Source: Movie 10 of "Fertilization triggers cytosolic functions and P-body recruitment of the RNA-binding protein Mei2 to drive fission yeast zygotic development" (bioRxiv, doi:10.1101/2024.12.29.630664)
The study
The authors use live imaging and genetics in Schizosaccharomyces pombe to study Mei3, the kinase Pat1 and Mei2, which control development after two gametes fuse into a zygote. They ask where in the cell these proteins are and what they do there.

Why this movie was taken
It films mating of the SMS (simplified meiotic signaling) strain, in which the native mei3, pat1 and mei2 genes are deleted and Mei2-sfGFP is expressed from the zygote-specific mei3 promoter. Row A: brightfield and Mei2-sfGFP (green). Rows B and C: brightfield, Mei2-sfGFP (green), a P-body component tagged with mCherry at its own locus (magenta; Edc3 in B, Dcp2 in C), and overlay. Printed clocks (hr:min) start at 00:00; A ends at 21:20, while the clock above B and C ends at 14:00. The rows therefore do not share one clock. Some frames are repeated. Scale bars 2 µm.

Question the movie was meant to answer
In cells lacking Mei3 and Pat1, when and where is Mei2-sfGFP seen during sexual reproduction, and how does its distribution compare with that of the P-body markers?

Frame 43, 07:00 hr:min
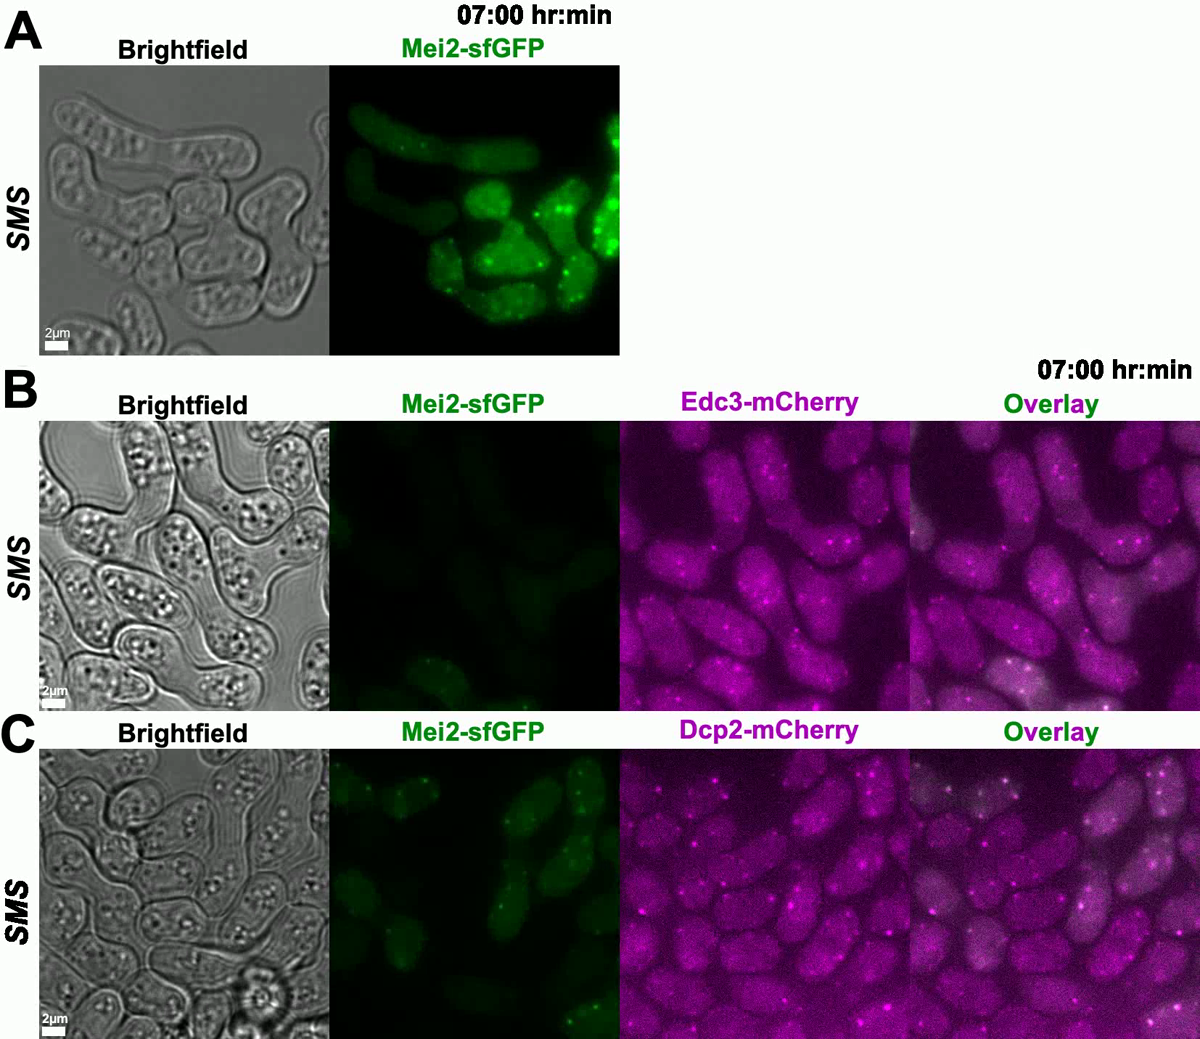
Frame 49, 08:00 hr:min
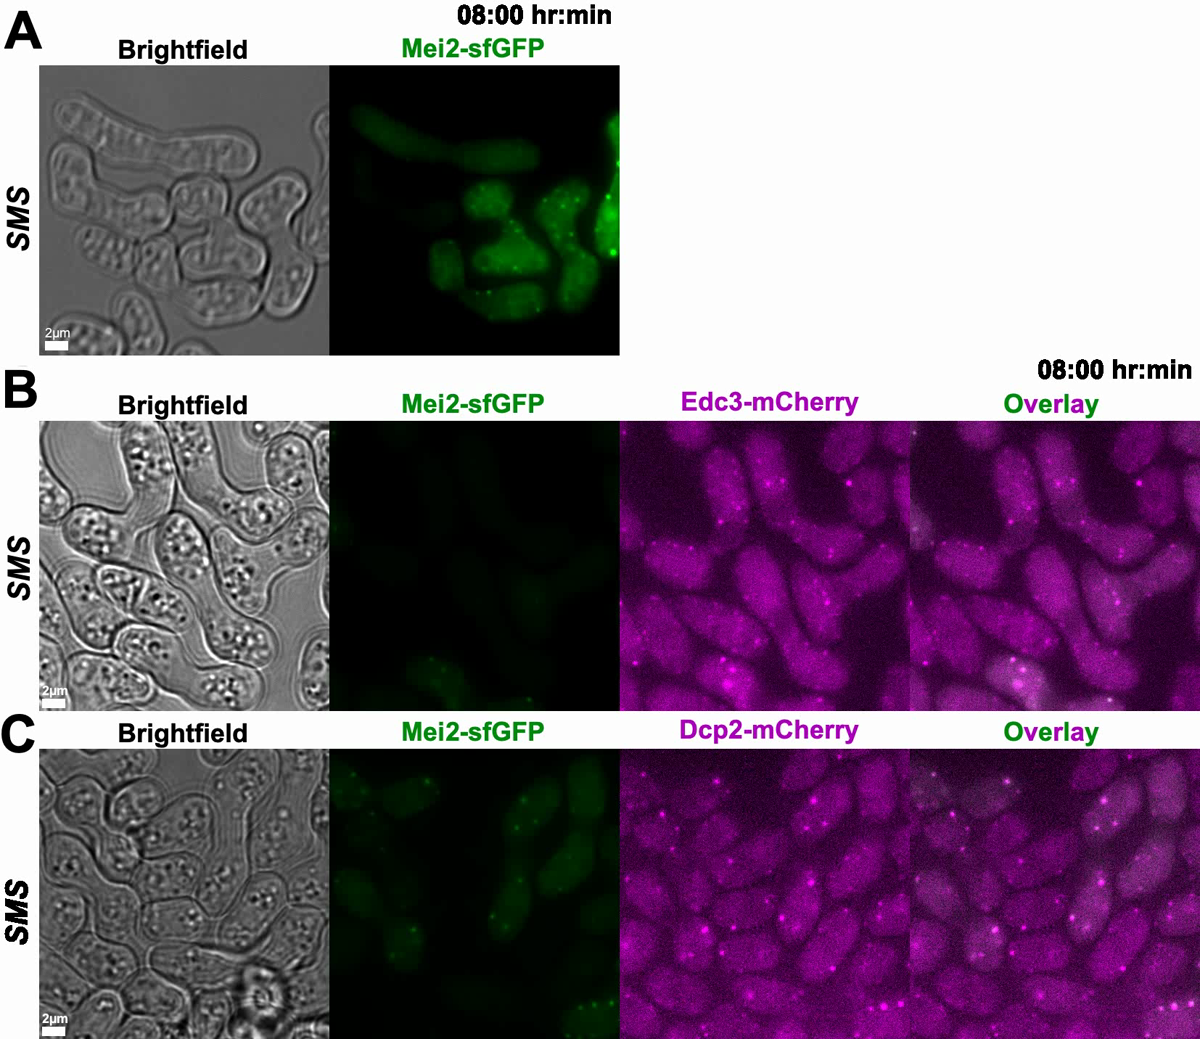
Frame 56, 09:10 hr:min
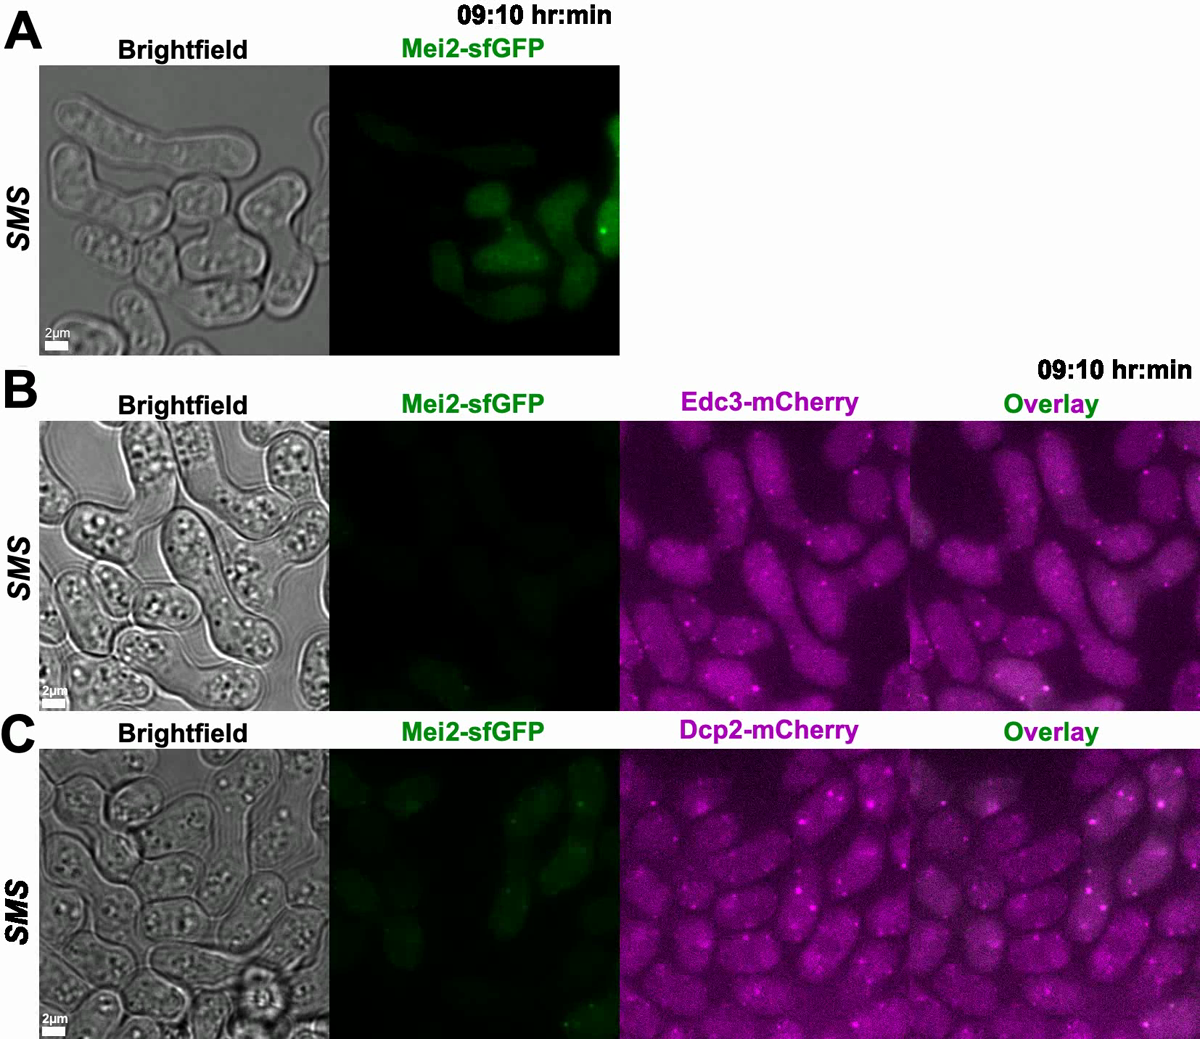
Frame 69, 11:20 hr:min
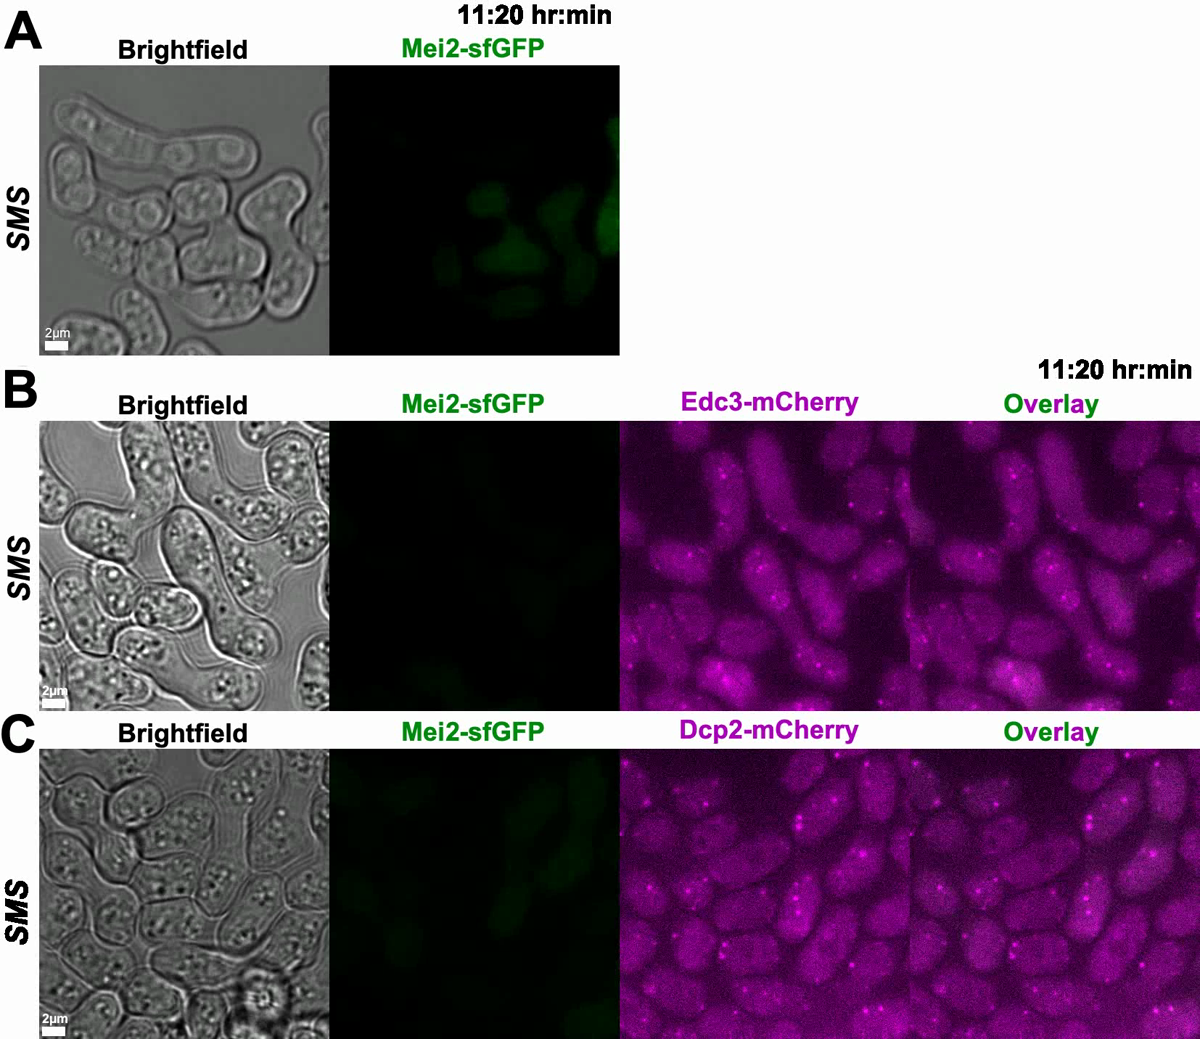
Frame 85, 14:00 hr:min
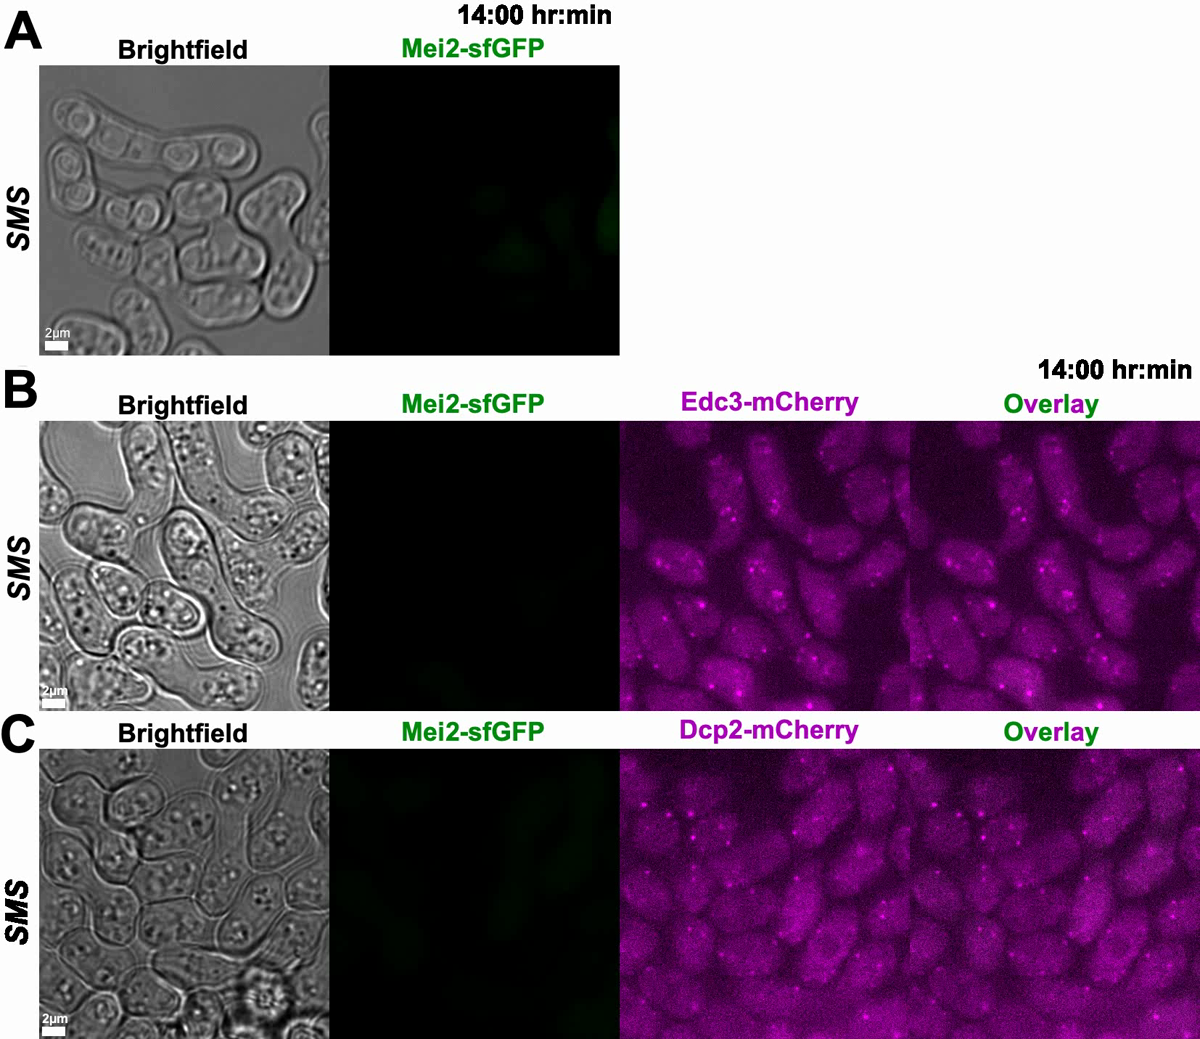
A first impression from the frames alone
Spore appearance tracks when Mei2 is cleared better than when Mei2 switches on. Seen: the two early zygotes fall to near background between about 08:00 and 10:20, and rounded spore-like bodies appear from about 10:20. Later zygotes switch on only two to three hours after them, but keep dim, even Mei2 until about 15:00-16:10 and show rounded bodies from about 17:10-18:50. The low-peaking youngest zygote is also late, so duration fits better than peak level. Inference: lingering Mei2 could delay the exit to spore building, for example by holding meiotic RNAs, or clearance and sporulation could both report one slower clock. The third Edc3-field pair, dim hours before ring outlines at about 13:00, is a partial counterexample, though its display scale is not comparable.

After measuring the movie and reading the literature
Meiosis regulator vanishes before spores appear
In one field of five mating yeast zygotes, those that lost the meiosis regulator Mei2 later also made spores later, but in normal cells Mei2 drops as the nucleus divides, so both times probably follow one meiotic clock, and nothing here shows that lingering Mei2 delays spores.

The causal question cannot be settled here: no Mei2 removal or stabilisation was filmed, and SMS zygotes carry no nuclear marker. What follows is correlation.

Mei2 drives fission yeast zygotes through meiosis. In SMS zygotes, which lack Mei3 and Pat1, it is made only after fusion. The first reader proposed that spores follow the time Mei2 is cleared better than the time it appears, and perhaps that lingering Mei2 delays them.

The ordering is present in 5 of 5 fully followed zygotes. Two early ones fall below ten grey levels at 08:00 and 09:20 and show rounded bodies near 10:40. Three later ones fall at 12:00-14:00 and show bodies at about 15:50-18:00. Clearance ranks with spore time at 0.95, onset at 0.63. Against it, half-loss does no better than onset by rank, one zygote separates the two, and spore times were judged by eye.

The loss has two shapes. Two of six row-A zygotes fall abruptly, 82% in 40 minutes; four of six, and nine of nine in the Edc3 and Dcp2 fields, decline gradually over the same measure. The delay from near-disappearance to spores is also not fixed: about 1.3-2.7 hours in the early pair, about 4 in the late three. The marker fields do not decide: one zygote shows rings about 3.5 hours after going dark, one is ambiguous, one was followed too briefly.

Wild-type movies suggest the order of events. In 4 of 4 zygotes with a nuclear marker, Mei2 steps down within about 20 minutes of stable nuclear splitting. In Movie 8B, 3 of 3 zygotes dim before spores are visible. In Movie 9, one of four wild-type zygotes clears by 09:30, three decline later, and mei4-delete zygotes remain bright until their panel freezes at frame 71. Mei2 loss thus looks tied to, and probably downstream of, meiotic progression. Because spores form after the divisions (established knowledge), a slow zygote should be late in both. This is the likeliest account, inferred for SMS and weakened by most SMS zygotes showing no visible step. A contribution of lingering Mei2 is not excluded.

The paper already states that SMS Mei2 'undergoes degradation at sporulation' (Fig S5C) and shows Mei2 absent from a four-nucleus zygote (Fig 2D). Fig 5 shows no timing. Rim4 in budding yeast gives a tested precedent for the causal idea (PMC13322200); SMS was known to start S-phase late (PMC7815208). What remains is a small lead: gradual loss in slow SMS zygotes that still sporulate, in three cells.

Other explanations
1. Lingering Mei2 delays spore building (reader's causal inference, about 10%). For: Mei2 falls before spores in 5 of 5 row-A zygotes and in B3; a perturbation precedent exists for Rim4 in budding yeast. Against: loss coincides with division in 4 of 4 wild-type zygotes and arrested mei4-delete zygotes keep Mei2, so loss looks downstream; late row-A zygotes wait about 4 h after near-disappearance, against 1.3-2.7 h in early ones, so clearance does not set a fixed delay. Not excluded.
2. Display-threshold or peak effect on the order within the late group (about 40% as a contributor). For: Z5 is dimmest and clears first; rank advantage vanishes at half-loss. Against: 10%-of-peak time gives the same 0.95; Z2 and Z5 have similar peaks and very different timing.
3. Later zygotes are slowed by starvation or imaging stress (about 35% as cause of the slow clock). For: onset-to-spore 8.5-9 h early, 10.8-14.2 h late. Against: no dose or medium control.
4. Bleaching, compression or flicker as cause of the step (under 5%): steps fall at different frames, neighbours are smooth. Bleaching could add to the slow decline and was not measured.

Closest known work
Nearest: the source preprint (opened), which already states degradation at sporulation in SMS. Left over: the per-zygote ordering in 5 cells, and the step in only 2 of 15 SMS zygotes. 
PMC7815208 (opened, keyword passages): introduces SMS; fusion to S-phase 91 +- 23 min against 35 +- 7 min in wild type. Same strain logic; no Mei2 clearance against spores in the passages read, and the spread is far below the hours here. 
PMC13322200 (opened, keyword passages): budding-yeast Rim4, where slowing degradation delays meiosis II and can block exit; same idea tested by perturbation in another species and protein. 
PMC5614563, PMC7859202 (abstract openings only): ubiquitin-mediated lowering of Mei2 in mitotic growth; different stage.

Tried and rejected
My earlier reading of B1 and B2 as zygotes that contradict the link: withdrawn after enlarging them; B1 is ambiguous and B2 was followed too briefly. Repeated frames in row A: none flagged. Global flicker as cause of the step: steps differ in time. Display floor as cause: other zygotes cross the same levels slowly. Step sought in rows B-C with the same measure: 0 of 9. Peak as predictor: weak. Movie 9 mei4 frames after 71 and cyc frames after 51 are frozen and discarded. Not run: automated spore scoring, bleaching correction, raw intensities.

